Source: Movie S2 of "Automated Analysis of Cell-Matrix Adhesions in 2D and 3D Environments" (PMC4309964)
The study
The authors build a MATLAB-based platform that segments and tracks cell-matrix adhesions in time-lapse images. They compare its output with manual tracking in cultured human cells on flat substrates, and also apply it to cells embedded in collagen gels.

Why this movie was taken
It is part of the flat-substrate imaging used to test the tracking in a second cell line. A U2OS cell transiently expressing GFP-paxillin, plated on a glass-bottomed dish coated with fibronectin, is filmed live by TIRF microscopy (60x objective, NA 1.45, 488 nm excitation). TIRF excites mainly fluorescence close to the glass. The single grey channel is GFP-paxillin; paxillin is an intracellular adhesion protein, so bright patches mark cell-matrix adhesions and brightness reports the amount of labelled paxillin there. No drug or other treatment is described. Single panel, no printed clock or scale bar; one frame every 30 s for 20 min (41 frames). The pixel size is not given.

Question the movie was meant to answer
How do the number, position, size and brightness of individual paxillin-labelled adhesions behave over time in a U2OS cell on fibronectin?

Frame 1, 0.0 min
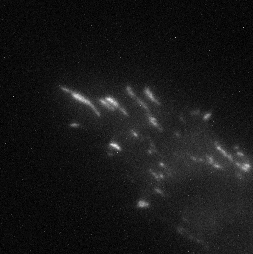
A U2OS cell is holding onto fibronectin through integrins, whose cytoplasmic tails gather talin, vinculin, paxillin and other proteins into plaques that couple to actin. From other work, small adhesions form near protruding edges. Some then enlarge and lengthen as actomyosin pulls on them, while others disassemble, and paxillin helps control this turnover as a scaffold for kinases such as FAK. Retracting regions can also make their adhesions slide inward or come apart. With no treatment applied, the movie follows the cell's own balance of assembly, disassembly and movement; GFP-paxillin reports how much labelled scaffold each adhesion holds, not the force it bears.

At the start, the cell already has a mixed population. Several long, tapered adhesions lie near the outer margin, roughly parallel and directed toward the cell body, as expected if stress fibres (unlabelled here) pull along that axis. The brightest are probably mature focal adhesions. Shorter, compact plaques are scattered along the other flank and further inward, and could be young, shrinking or simply small. The diffuse signal under the cell body is probably unassembled cytosolic paxillin near the glass. One frame cannot show whether this region is advancing or retracting.

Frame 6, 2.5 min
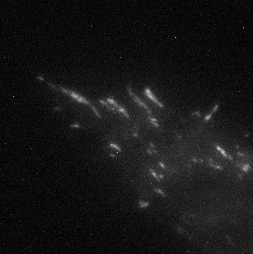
The cell is extending its footing outward at two places while older adhesions inside lose paxillin, which suggests this margin is advancing locally. Beyond the tip of the longest adhesion, a separate paxillin spot appears at about 1 to 1.5 min, and a faint strand then links it to the older plaque. Because the older plaque's inner end stays put, this is new assembly further out rather than sliding. The membrane probably protruded there first, letting integrins engage fresh fibronectin; the strand may follow an actin bundle. On the opposite flank, a compact plaque grows outward into a rod, its inner end also nearly fixed.

Turnover differs between neighbours. One outer adhesion brightens and lengthens toward the cell body, perhaps maturing on an actin bundle, while the long adhesion beside it thins. Further in, the bright plaque just inside the concave edge loses nearly half its paxillin, and a small plaque near it dims by about as much without disappearing. Photobleaching could contribute to the dimming, but not to these simultaneous gains. Most adhesions hold their positions, so there is no sign of general retraction.

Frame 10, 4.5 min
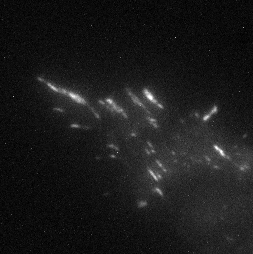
The cell is now reinforcing its new footing, and it also tests fresh ground on its lower flank. The strand beyond the longest adhesion fills with paxillin, most strongly after 3.5 min, and merges with the older plaque while its outer tip stays put. Scaffold is therefore being recruited along an established track, probably where integrins and talin already link fibronectin to an actin bundle. Outside the lower flank, well beyond any existing plaque, a faint spot appears at 3.5 min, peaks at 4.0 min and weakens by 4.5 min, as a nascent adhesion that has not yet stabilised would.

Other peripheral adhesions also consolidate: the one that was brightening earlier becomes broader and brighter, and the rod on the far flank gains paxillin at its outer end. Two small plaques near the longest adhesion lengthen, one gaining a faint inward tail by 4.0 min. The diffuse signal under the cell body rises by roughly a sixth over the same interval, so modest brightening may be shared focus or illumination; the new strand and the lengthening exceed it.

Further in, turnover remains local. One short plaque fades while its close neighbour persists and brightens, and a cluster near the cell body loses paxillin as a nearby streak intensifies. These losses against a rising background suggest that each adhesion sets its own balance of paxillin binding and release.

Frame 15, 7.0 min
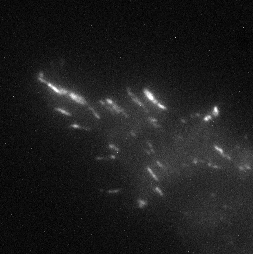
The cell starts extending again, this time on several fronts, while it takes apart older adhesions behind them. At the tip of the longest adhesion, paxillin gathers in a new spot from about 6.0 min, angled away from the old axis. Faint patches appear beyond it by 7.0 min, probably nascent adhesions under a fresh protrusion, although the membrane is unlabelled.

Along the flank beside it, a faint plaque lengthens inward into a spindle while its outer end stays nearly fixed, which fits maturation along an actin bundle. The tentative contact outside the lower flank recovers after 5 min as a short rod, and another faint rod forms just outside the plaques at the concave edge, so this side is gaining new ground too.

The rod on the opposite flank loses paxillin in its middle as its outer end brightens and turns, leaving two foci. This looks like remodelling, with local release and new recruitment, rather than sliding of the whole adhesion. The brightest outer adhesion gains a second paxillin focus at its inner end, set off from the first by a dimmer waist from about 6 min. The inner streak, meanwhile, loses about a third of its paxillin, and its already faint neighbour disappears. Turnover is therefore becoming more clearly biased, with gains mostly peripheral and losses mostly inside, although one plaque between the longest and brightest adhesions also dims.

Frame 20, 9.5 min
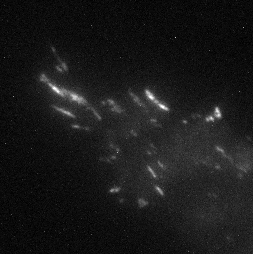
The cell converts the tentative foothold near the longest adhesion into a more persistent one. The faint patches seen at 7.0 min resolve into two foci by 8.0 min, with another spot further out; from 8.5 min a thin paxillin strand links that spot back to them. This supports the nascent-adhesion reading. The strand runs more steeply than the old adhesion, so these contacts probably engage a differently oriented actin bundle under a new protrusion. Nearby, the spindle brightens and now lengthens at both ends, suggesting recruitment of more scaffold rather than sliding.

The new rod outside the lower flank loses its outer end by about 8.5 min, then refills as a shorter, brighter plaque, and a small spot appears beside it from 8.5 min. A contact can therefore shed part of itself and still stabilise.

Further in, the inner streak loses more than a third of its paxillin as its tail becomes faint and drawn out. The small cluster beside it nearly vanishes by 8.5 min but partly recovers by 9.5 min, so low paxillin did not commit it to disassembly. One plaque between the longest and brightest adhesions also dims; its neighbour's slight loss is no greater than a shared dimming of the whole cell, probably focus or illumination.

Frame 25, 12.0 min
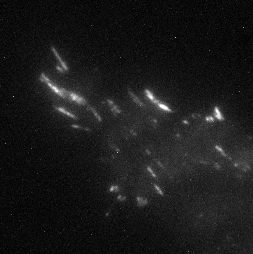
The cell matures its newest foothold into a continuous adhesion. Beyond the longest adhesion, the thin strand and its inner focus fill with paxillin into one straight rod by about 11 min. Its outer tip barely moves, and the smaller companion focus persists beside it. This pattern suggests recruitment along a single actin bundle rather than sliding. In the brightest adhesion, the inner focus gains nearly half again as much paxillin and extends slightly toward the cell body, while the outer half and the waist between them hold steady. The outer focus of the far-flank rod, split earlier, elongates into a short rod of its own.

On the lower flank, the small plaque strengthens from 10.5 min. A new spot appears outside it at 11.5 min, and by 12 min a very faint line joins the spot to the plaques behind. This is probably a filopodium with paxillin at its tip, though the membrane is unlabelled.

Further in, several short plaques keep fading, including the patches at the concave edge and the neighbour of a persistent short rod. The inner streak, however, regains paxillin after 10.5 min, so its earlier dimming was not the start of irreversible disassembly.

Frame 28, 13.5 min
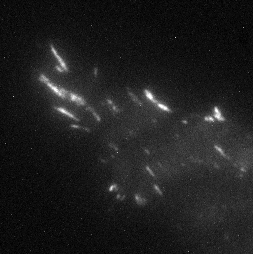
The cell lays down a new contact in the gap between its newest foothold and the brightest adhesion, suggesting protrusion has spread sideways along this margin. A faint paxillin patch appears there by 12.5 min, well outside any existing plaque, and sharpens into a short rod by 13.5 min. Because it forms away from older adhesions and lies at a different angle from its neighbours, it is probably a nascent adhesion linked to a separate actin bundle under an unlabelled protrusion.

The whole cell brightens by nearly a fifth in this interval, probably through focus or illumination. The foothold rod gains about three-quarters, far more than this, so it is still recruiting scaffold; the spindle and the brightest lower-flank plaque gain only modestly more than the cell as a whole.

Not every outpost survives: the spot outside the lower flank and its faint link are gone by 12.5 min, after about a minute, and only a trace of a line shows there at 13 min. This fits a filopodium that did not stabilise, although brief lift-off from the glass could look the same. Several small inner plaques lose paxillin even as their surroundings brighten, so their loss is real.

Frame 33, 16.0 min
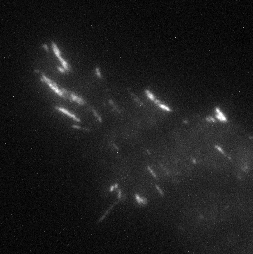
The cell anchors a thin process outside its lower flank, close to the path of the probe that failed at 12 min. A faint stub is visible by 14.5 min, but at 15 to 15.5 min a separate distal segment shows well beyond it, and only at 16 min has the stretch between filled in as one straight line. Paxillin therefore did not simply advance with a growing tip: the process was probably already extended, with its far end engaging fibronectin before its shaft. In other U2OS cells on fibronectin, stable filopodia likewise show paxillin briefly at the tip and then in the shaft (PMC6345628), though a process settling onto the glass would look similar. Meanwhile small plaques at its base rearrange into a short rod, and the neighbouring lower-flank plaque gains paxillin. A retraction fibre is less likely because these plaques do not withdraw.

At the opposite margin, the contact in the gap brightens and lengthens, so it has stabilised. The foothold rod thickens in its outer half, and a spot first hinted at beside its tip at 14 min is distinct by 16 min, probably another nascent adhesion.

The two plaques between the longest and brightest adhesions lose nearly half their paxillin. At the far flank, the outer rod fills in as its inner companion dims, extending the outward bias.

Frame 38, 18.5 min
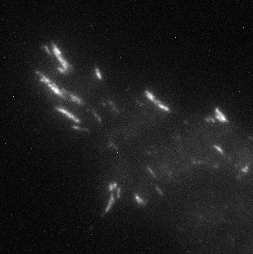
The cell turns the thin process on its lower flank into a sturdier adhesion. Its bright end draws back slightly until about 17 min, then largely holds, while the shaft thickens, gains paxillin about fourfold and swings into line with the base plaques by 18.5 min. Probably actin realigns the process as integrin contacts recruit scaffold along it. In other U2OS cells, paxillin clusters in filopodial shafts became focal adhesions when the lamellipodium advanced over them (PMC6345628). Without an actin or membrane marker, partial retraction of the process beside a new adhesion remains possible. A faint separate spot beyond the shaft at 18.5 min hints that the process, or a new one, still reaches further.

At the opposite margin, the gap contact dims briefly, then brightens and lengthens inward from 17.5 min. The spot beside the foothold rod stretches into a short streak, so it too has stabilised. The longest adhesion extends outward through a faint spot beyond its tip while its inner half loses about a quarter of its paxillin, so its material is shifting toward the margin by exchange rather than by sliding. The brightest adhesion's inner focus also starts to lose paxillin.

Older contacts behind keep disassembling: one of the two fading plaques is nearly gone and the inner streak loses its tail. However, a patch deeper under the cell body brightens from 18 min, so the outward bias is not absolute.

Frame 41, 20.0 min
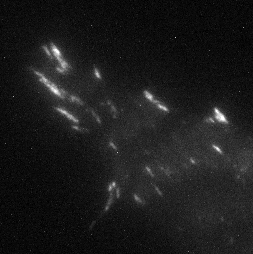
The cell keeps probing outward at both margins, but its newest contacts are not all lasting. The longest adhesion pushes a thin paxillin strand further past its outer tip as its inner half dims, and the streak beside the foothold rod fills in, so recruitment continues at this edge. On the lower flank, the faint spot beyond the thickened shaft persists and lengthens into a segment, joined to the shaft by a dim line at 20 min, while the shaft loses about a third of its paxillin. The shaft is therefore still remodelling; a filopodium probably still extends or touches down along that line. The plaque beside it loses about half its paxillin.

Behind the margin, turnover runs both ways. The deep patch that brightened from 18 min peaks at 19 min and has largely dispersed by 20 min, yet a faint patch just inside the concave edge sharpens into a short rod. Of the two plaques between the longest and brightest adhesions, one becomes slightly clearer again while the other is essentially gone, so neighbouring contacts with a similar history can part ways. The brightest adhesion keeps its two foci and the waist between them, but both foci dim, the inner one more.

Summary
The U2OS cell grips fibronectin through integrin adhesions that couple to actin, and it exchanges footholds by adding paxillin scaffold at some sites while losing it at others. It first built outward from its longest adhesion (1 to 4.5 min). That adhesion was gradually replaced toward the margin: from 7 to 20 min its outer extension gained about half again as much paxillin while its older segment lost about 60%. From 6 min nascent contacts formed beyond it and became a continuous rod by about 11 min. Another contact appeared in a gap at 12.5 min and stabilised. On the lower flank, a contact first seen at 3.5 min wavered, then matured by 9.5 min. A brief probe there at 11.5 to 12 min failed; a probable filopodium appeared from 14.5 min, followed by a paxillin-rich shaft. The brightest adhesion added a second, inner focus from about 6 min with its outer end nearly fixed. Many inner plaques faded meanwhile, suggesting local advance, although membrane, actin and force were not imaged. Lengthening need not report tension: in other U2OS cells adhesions elongated at an unchanged rate after tension was cut by 75% (PMC3726642).

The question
The movie answers this partly. Adhesions turned over individually: new ones formed mainly at margins (3.5, 6 to 8, 12.5 and 14 to 16 min), while many inner plaques shrank or disappeared (compare 0, 12 and 20 min). A rough automated count found about 30 patches at both ends (26 to 37 between), with total area about 10% larger at the end, so gains roughly balanced losses; the count depends on the threshold and on merging and splitting. Most persistent adhesions stayed nearly in place and changed size by gaining or losing paxillin at their ends. Small shifts differed between sites, so shared stage drift does not explain them. The whole cell brightened and dimmed slowly, with peaks near 7 and 14 min, probably from focus or illumination, so modest brightness changes then are unreliable; opposite changes in neighbours are not explained by this or by bleaching. Absolute size and generality remain unresolved in one partial cell without a scale. Lifetimes do too, since mature U2OS adhesions averaged about 55 min elsewhere (PMC3726642).

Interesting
The far-flank adhesion changed axis. Its rod at 4.5 min gave way by 12 min to an outer rod lying roughly across the old direction, which became a wedge by 16 min. Local actin tension may have rotated; I am confident of the change, less of the cause. Imaging actin with traction forces, with and without mild myosin inhibition, would test this.

Old sites may be reused. A bright plaque inside the concave edge at 0 min was faint from 12 to 17 min, then a short rod stood at nearly the same place at 20 min. Retained integrin or altered fibronectin could favour reassembly; confidence is moderate, since focus could contribute. Dual imaging of integrin and labelled fibronectin, with a membrane marker, would help.

The lower-flank process may have seeded an adhesion. Paxillin showed at its far end by 15 min, along the shaft by 16 min and in a thick shaft by 18.5 min. In U2OS filopodia elsewhere, paxillin also went from tip to shaft and then into focal adhesions (PMC6345628), but a causal link here is uncertain. Imaging myosin-X, actin and membrane, then ablating such processes, would test it.

